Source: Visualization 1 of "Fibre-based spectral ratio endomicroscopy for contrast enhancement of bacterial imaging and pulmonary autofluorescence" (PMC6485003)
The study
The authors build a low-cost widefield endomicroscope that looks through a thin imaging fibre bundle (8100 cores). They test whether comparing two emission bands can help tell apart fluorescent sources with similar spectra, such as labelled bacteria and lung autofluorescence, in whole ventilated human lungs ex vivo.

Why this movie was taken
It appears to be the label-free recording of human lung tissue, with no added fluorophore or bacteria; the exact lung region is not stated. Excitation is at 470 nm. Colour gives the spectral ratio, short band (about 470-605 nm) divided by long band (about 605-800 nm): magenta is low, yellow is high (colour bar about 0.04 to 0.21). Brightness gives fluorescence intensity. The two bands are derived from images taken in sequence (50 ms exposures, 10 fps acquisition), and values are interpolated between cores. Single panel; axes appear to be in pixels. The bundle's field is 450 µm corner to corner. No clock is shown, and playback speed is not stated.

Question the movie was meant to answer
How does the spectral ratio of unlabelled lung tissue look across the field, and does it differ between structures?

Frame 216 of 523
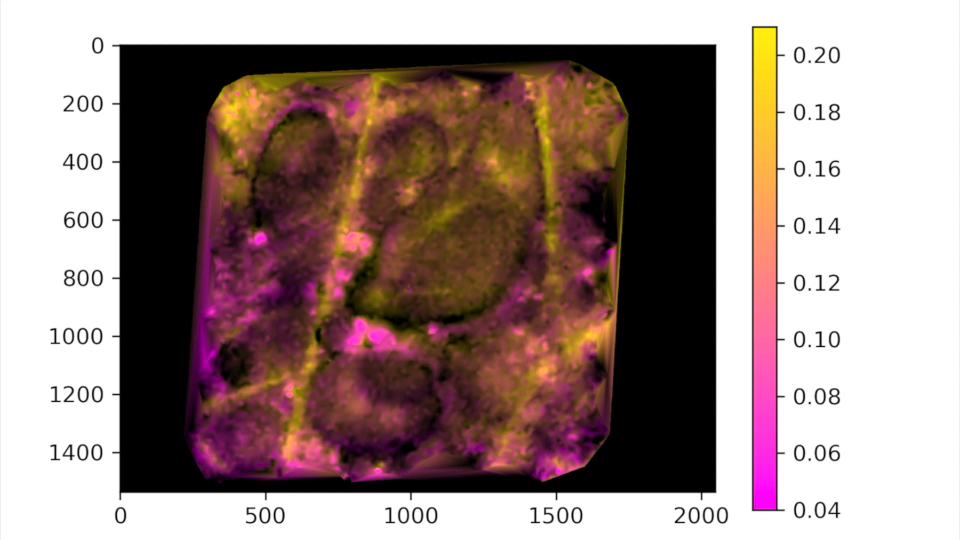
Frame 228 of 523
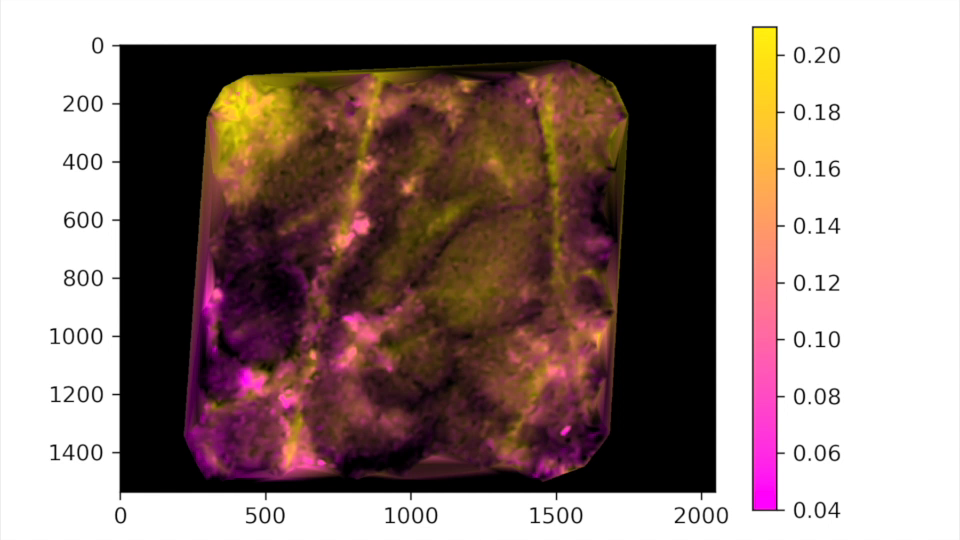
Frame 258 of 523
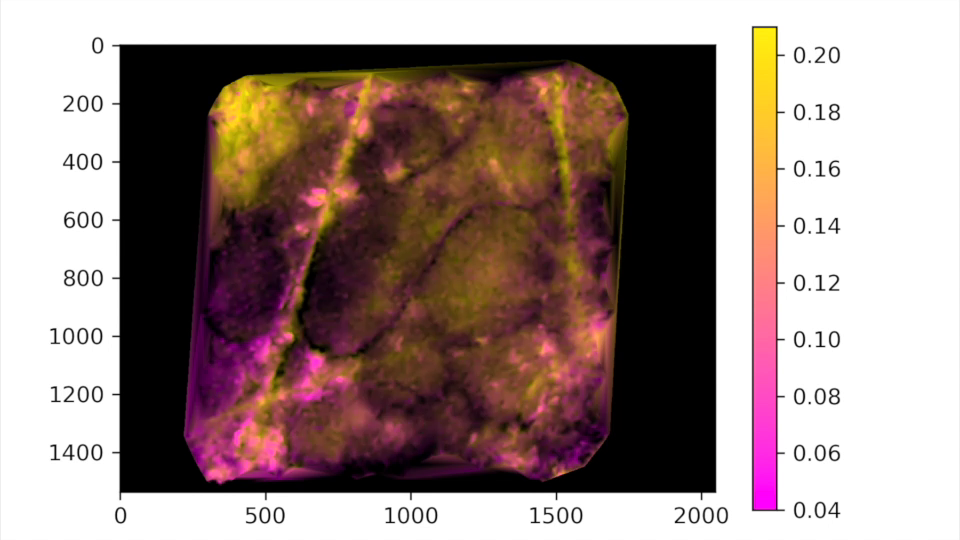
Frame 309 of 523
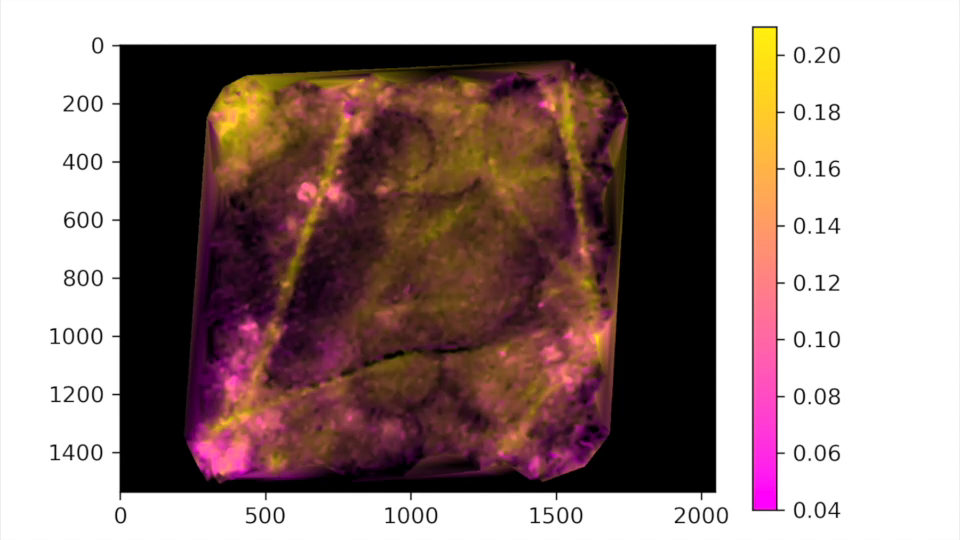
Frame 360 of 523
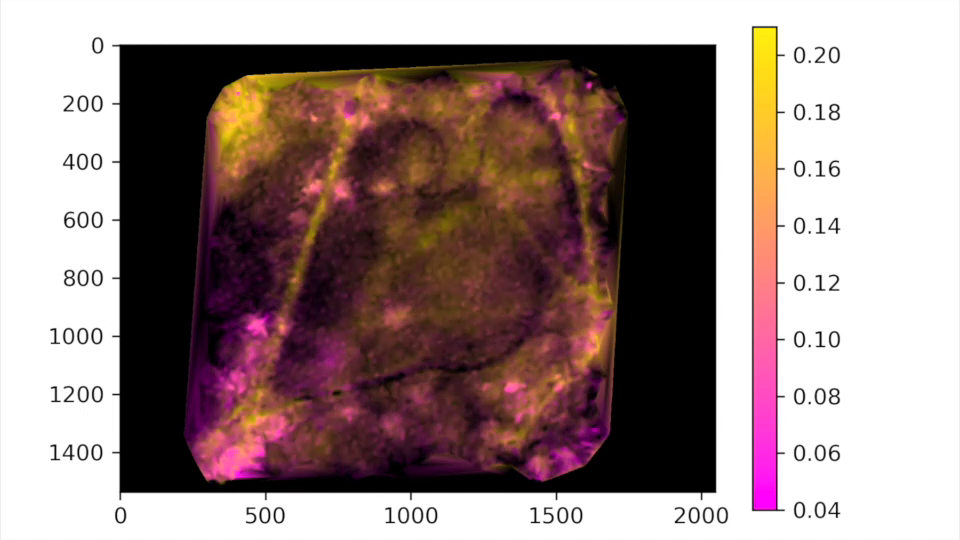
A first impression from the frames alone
A continuous border rocks, then sweeps about 85 µm past fixed streaks, as a pinned film would on release. Seen: the thin dark line shifts back and forth through 291, then by 302 it lies far toward the lower field, partly along the side branch, still one line. The diagonal streak inside stays put. Known: liquid films and contact lines pin on ridges and release abruptly, and surfactant changes their mobility. Inference: this resembles stick-slip or a foam-type rearrangement between bubbles, not motion of an alveolar wall. Such events in distal air spaces could contribute to sudden opening and to shear on epithelium.

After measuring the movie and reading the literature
Bubble-like film sweeps across view of lung
In one fibre-endoscope movie of unlabelled human lung, a thin dark line that looks like the wall between two air bubbles rocks about a nearly still point, slides some 60 to 85 micrometres past stationary tissue within a few images, settles, and later creeps back.

Untested first: nothing here identifies gas or liquid, measures depth or records pressure, and there is one fast sweep in one recording. Visualization 2 opens with the same recording, so it adds no replicate.

The observation itself holds. A thin dark line between two rounded pockets rocks, sweeps down, and settles. Each new image lasts three file frames. The line is caught at intermediate positions in 294, 297 and 300. From its place at 288 it has moved 61 um by 300, 69 um by 303 and 88 um by 330; the late part is slow settling. It stays low until 417, then returns about 49 um at a steady slow rate and ends as a shrinking arc.

Tissue does not travel with it. Two strands and the lower patch move at most about 1 um. Texture in the swept patch partly persists after fibre-core pattern is removed (mean 0.18, 42 of 42 pairs positive, against -0.03 for an unrelated field), but some shifted controls reach 0.33, so this support is moderate. The coloured edges come from taking two bands in sequence. They reverse sign with direction and disappear when the line is still, which independently confirms motion.

I infer a liquid film or meniscus between gas pockets. The field holds many dark-rimmed cells that deform and vanish, and the line is about as narrow as the core spacing. That sharpness favours a place at the fibre face, so bubbles trapped by the probe are more likely than native alveolar foam. The displayed ratio in the one swept patch fell from about 0.152 to 0.137 without tissue shift, so what lies in front of tissue may alter the ratio.

Pinning gains some support. On both passages the line hangs near one spot at x=400: it varies 4.2 um there during rocking, and moves only about 3.5 um on the return while positions 20 and 40 pixels away move 16 and 20 um. Against it, the far left end drifted 16 um before the sweep, and the course is fast-then-slow relaxation, which a neighbouring bubble losing pressure would also give. A bright body seen there once the line has gone may be the pin; that is inference. Sudden alveolar opening, surfactant effects and epithelial shear have no evidence here.

The source paper pictures the line as lung tissue in Figs 6 and 7 but does not describe its motion. Moving foam films and reopening interfaces are known. The practical value is a caution: such borders can be mistaken for alveolar structure.

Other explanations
1) Pressure-driven bubble resizing or T1/T2 foam rearrangement without pinning, about 35%, overlapping the film claim. For: fast-then-slow course, oval cell below overrun, cells lost at 459-465. Against: near-still node on 2 of 2 passages, although a pivot can arise from geometry.
2) Native film inside an airspace, about 20%. For: lung was ventilated and imaging called alveolar. Against: resolution-limited line under a lensless contact fibre; depth not measured.
3) Septum or tissue fold, about 8%. Against: strands at most 1 um, return as a free shrinking arc. For: no depth resolution, and a transparent fold could slide over other tissue.
4) Probe slip or drift, below 3%: strands still.
5) Sequential-band artefact, below 2%: explains the colour fringes, not about 40 updates at the new position.

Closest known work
PMC6485003 (opened): nearest; same recording and line as stills, and the sequential-band warning. Left as new: identifying the line as a probable film, its measured motion and the direction-dependent fringe.
PMC6435646 (opened at passages): nearest known physics; film collapse in a quasi-2D foam by high-speed video. Same: films between bubbles in a thin layer. Differs: detergent foam, ruptures rather than slow return, no lung.
PMC6267411 (opened at passages): review of airway reopening by an entering air bubble, from models and in vitro work. Same: moving interface in lung context. Differs: no film imaged in situ, no probe.
PMC12251131 and PMC5755507 (opened at passages): lung endomicroscopy; returned passages concern motion or uninformative frames and dark air sacs, not bubble films.
PMC4667246 (abstract only): stick-slip of an evaporating droplet. PMC7813943 (abstract only): reopening injury.
Older alveolar-foam work is recalled only; a search did not find it.

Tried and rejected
Joint rocking with the upper line: not usable; its track hit window limits and correlation was unstable (0.29 over 267-291, 0.66 over 225-291). Breathing rhythm: too few cycles, no clock or pressure. Line switching: rejected by intermediate positions and fringe reversal. 'Whole left half fixed': rejected, only a node near x=400 is nearly still. Texture due only to core pattern: made unlikely by template removal, though the largest shifted control (0.33) exceeds the mean effect (0.18). Return tracks jumping between lines (x=380 from 435, x=420 and 440 from 459) discarded. Ten searches gave no direct report of such a film sweep in lung endomicroscopy; open titles and abstracts only.

